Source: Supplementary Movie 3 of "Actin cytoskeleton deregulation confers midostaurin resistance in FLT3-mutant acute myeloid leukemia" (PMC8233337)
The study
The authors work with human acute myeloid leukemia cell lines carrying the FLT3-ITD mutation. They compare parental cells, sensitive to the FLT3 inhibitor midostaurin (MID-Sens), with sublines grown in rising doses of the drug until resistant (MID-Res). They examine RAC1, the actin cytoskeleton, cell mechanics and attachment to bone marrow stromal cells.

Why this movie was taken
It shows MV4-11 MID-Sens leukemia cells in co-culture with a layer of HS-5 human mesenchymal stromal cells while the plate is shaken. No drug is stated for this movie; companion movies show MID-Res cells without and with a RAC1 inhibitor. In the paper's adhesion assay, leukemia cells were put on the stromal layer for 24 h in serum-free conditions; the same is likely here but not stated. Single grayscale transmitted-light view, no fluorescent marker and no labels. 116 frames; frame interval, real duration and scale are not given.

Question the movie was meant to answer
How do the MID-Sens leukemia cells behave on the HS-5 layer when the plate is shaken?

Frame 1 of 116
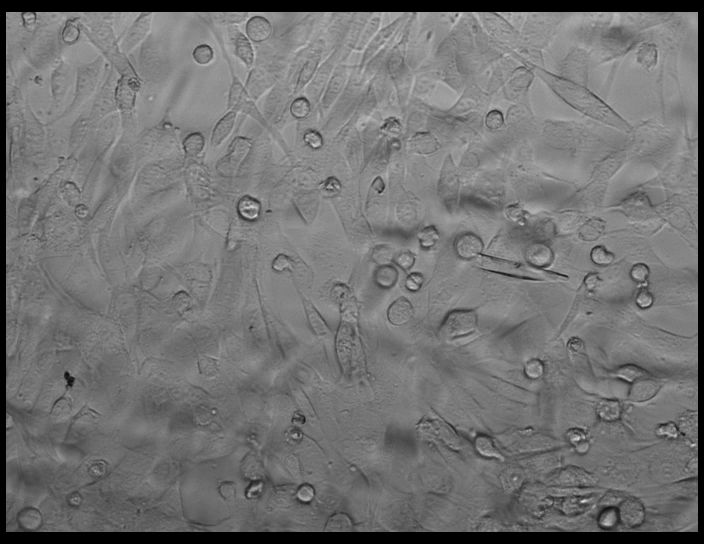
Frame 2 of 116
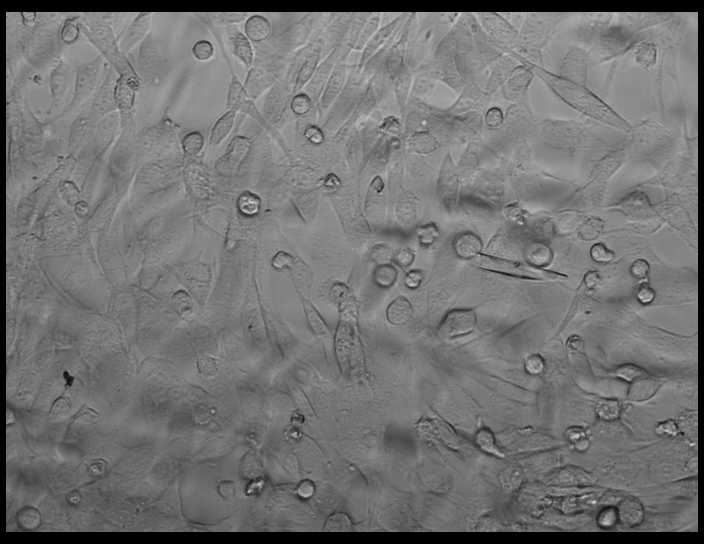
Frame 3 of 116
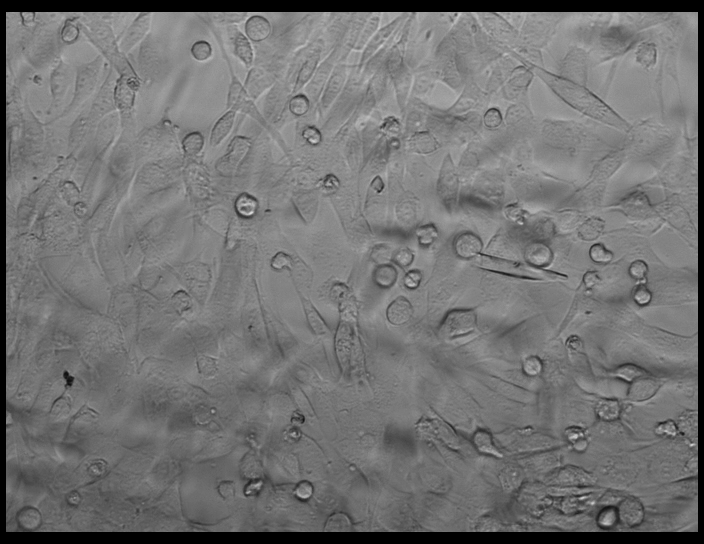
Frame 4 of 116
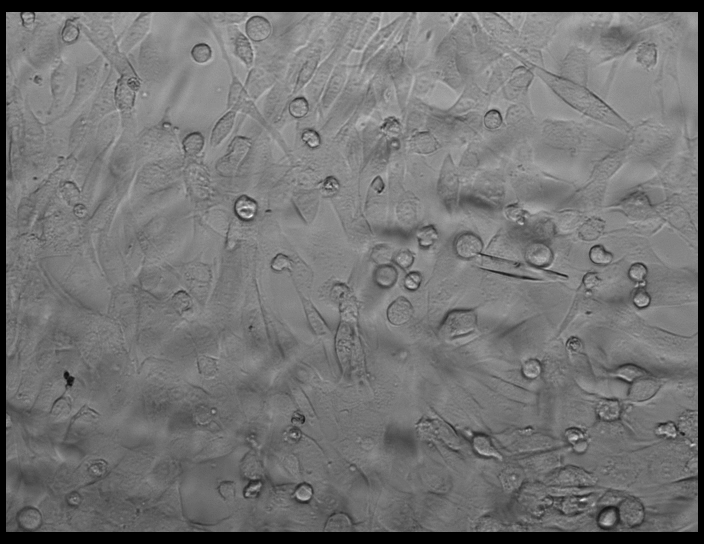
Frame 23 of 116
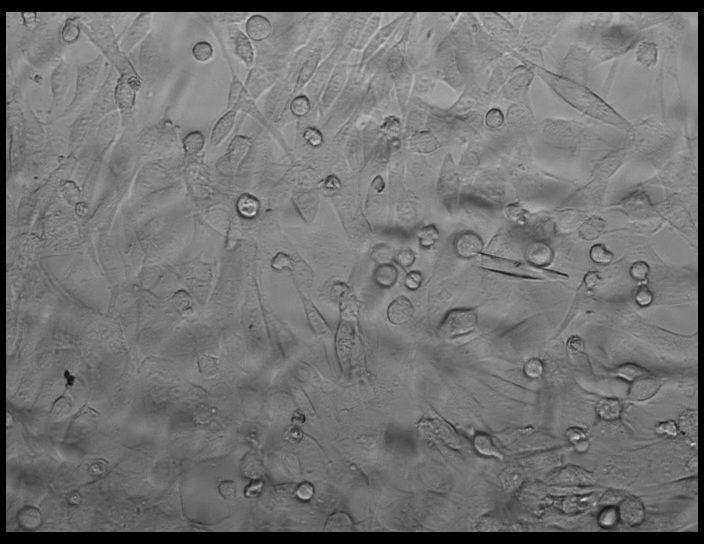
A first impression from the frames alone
The midpoint of the rocking seems to creep across the stroma by about a fifth of a cell diameter without release. Seen: the bright cell ends farther along the speck's flank than it began. From about frame 63 the single cell and the pair also sit slightly displaced relative to the fixed stromal edges, in a direction that need not match the bright cell's. Inference: a weak contact could creep by bond turnover, tether lengthening or ratchet-like re-anchoring under cyclic drag, so the cell is neither fixed nor free. Sampling different phases of the shake could mimic part of this.

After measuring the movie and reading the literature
Shaken leukemia cells slowly shift where they cling
In a shaken dish, most loosely held leukemia cells sway together while the middle of each cell's sway slowly shifts, by up to about a fifth of a cell width, without the cell letting go; whether the shaking itself causes this is not shown.

The shift is real, but the movies do not show what causes it. There are no frames after shaking, no long record of unshaken loose cells, and no view of the contact.

Loosely held MV4-11 sensitive cells on HS-5 stroma sway together, and the position around which they sway also moves. After registration to the stroma, the bright cell's midpoint moves 4.6 px down, the single cell's 3.6 px up and right, and the pair's 2.2 and 1.4 px. With diameters of 17-23 px this is 8-20% of a cell, so "a fifth" fits the bright and single cells only. Of 18 swinging cells, 16 shift by more than 1 px and two do not; six non-swinging controls stay within 0.1 px. Picking objects by fast swing alone gives 17 of 27.

The trends for the named cells survive correction for shake phase and amplitude; one other cell's (grain) vertical shift does not. A shared flow bias is unlikely to be the main cause in Movie 3, since cells swing together yet their midpoints diverge and a common bias explains under a fifth of slow variance.

Looseness and shift go together elsewhere: the one swinging cell in Movie 4 and all five in Movie 5 shift, while firm cells hardly do. The Movie 4 cell's vertical shift builds as its swing begins. Larger swings go with larger shifts among the 16 shifting cells.

Other results go against shaking as the cause. In Movie 5, four of five loose cells moved 0.15-0.45 px in the still frames before shaking, when 15 firm cells moved at most 0.012 px. Some later displacement reverses, and the Movie 4 cell stops drifting while still swinging. Gentle residual currents or active movement therefore remain possible. The seven unshaken cells of Movie 1, drifting at most 0.4 px, may simply be firmly attached.

Passive creep under drag is still the single likeliest account, at less than even odds. Lean and reshaping contribute to the bright cell. Bond turnover, tethers and ratcheting are untested. Timing also differs from the first report: the pair moves near frames 31-33.

The source paper reports no such shift. Shaking was probably unmatched between movies, so sensitive and resistant cells cannot be compared. The nearest paper opened describes weakly attached amoebae displaced by steady flow. What is left as new is the setting and the cell-specific directions. A recording with rest before and after constant shaking would decide it.

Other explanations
(a) Lean, roll or reshaping about an unmoved anchor. About 22% as main cause; probably a large part for the bright cell (texture and outline change). Against for others: upper pair, single and tr stay round and both edges of their swing move in x.
(b) Active movement or shape change by loosely attached, living cells, not needing shaking. About 20%. For: pre-shake movement in 4 of 5 loose Movie 5 cells; each cell has its own direction. Against: 7 unshaken cells in Movie 1 drift <=0.4 px, but these may be firmly held.
(c) Mean flow bias, slow current, tilt or phase sampling. About 12%. For: Movie 5 loose cells share an early y offset that partly reverses. Against in Movie 3: cells swing together (correlation mostly >=0.9, lowest 0.76) but midpoints diverge (bright, tl, bot, r578, flip down; single, pair, top, tr up-right), and a common bias scaled by swing explains only 14% (y) and 18% (x) of slow variance.
(d) Drift, focus or tracking error. About 1%: controls hold to <=0.1 px.

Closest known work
Nearest: PMC11592243 (opened), Dictyostelium under steady shear; an adhesion-defective mutant moves mainly along the flow, and cells loosen and round up before detaching. Same: weakly attached cells displace while attached. New here: swaying drag, leukemia cells on stroma, directions that differ between cells.
PMC5491521 (passages opened): bacteria held by tethers that detach and re-attach; larger vibration with weaker adhesion; slow growth of displacement without release. Differs: Brownian, nanometre scale, on glass.
PMC6857480 (passages opened): review; bonds peel from one edge, cells flow at long times. No cyclic midpoint creep in those passages.
PMC5349612 (passages opened): HL-60 cells rolling with uneven adhesion; rolling, not confined sway.
PMC8230032 (abstract only): neutrophil tethers extend.
PMC8233337 (source): weak adhesion of sensitive cells, no creep.
No report of this shift on stroma came up in the searches.

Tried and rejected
Whole-field drift (real, removed). Frame-1 template only (poor for the reshaping bright cell; median and rim templates agree on its shift). Phase matching alone (only 2 late frames; regression used). Common-bias model (14-18% of variance). Single-step model (not clearly better than a line). Selection by total variance (drift-sensitive; repeated on fast swing). Firm claim that shaking causes the shift (dropped after). First tracking run gave no output.

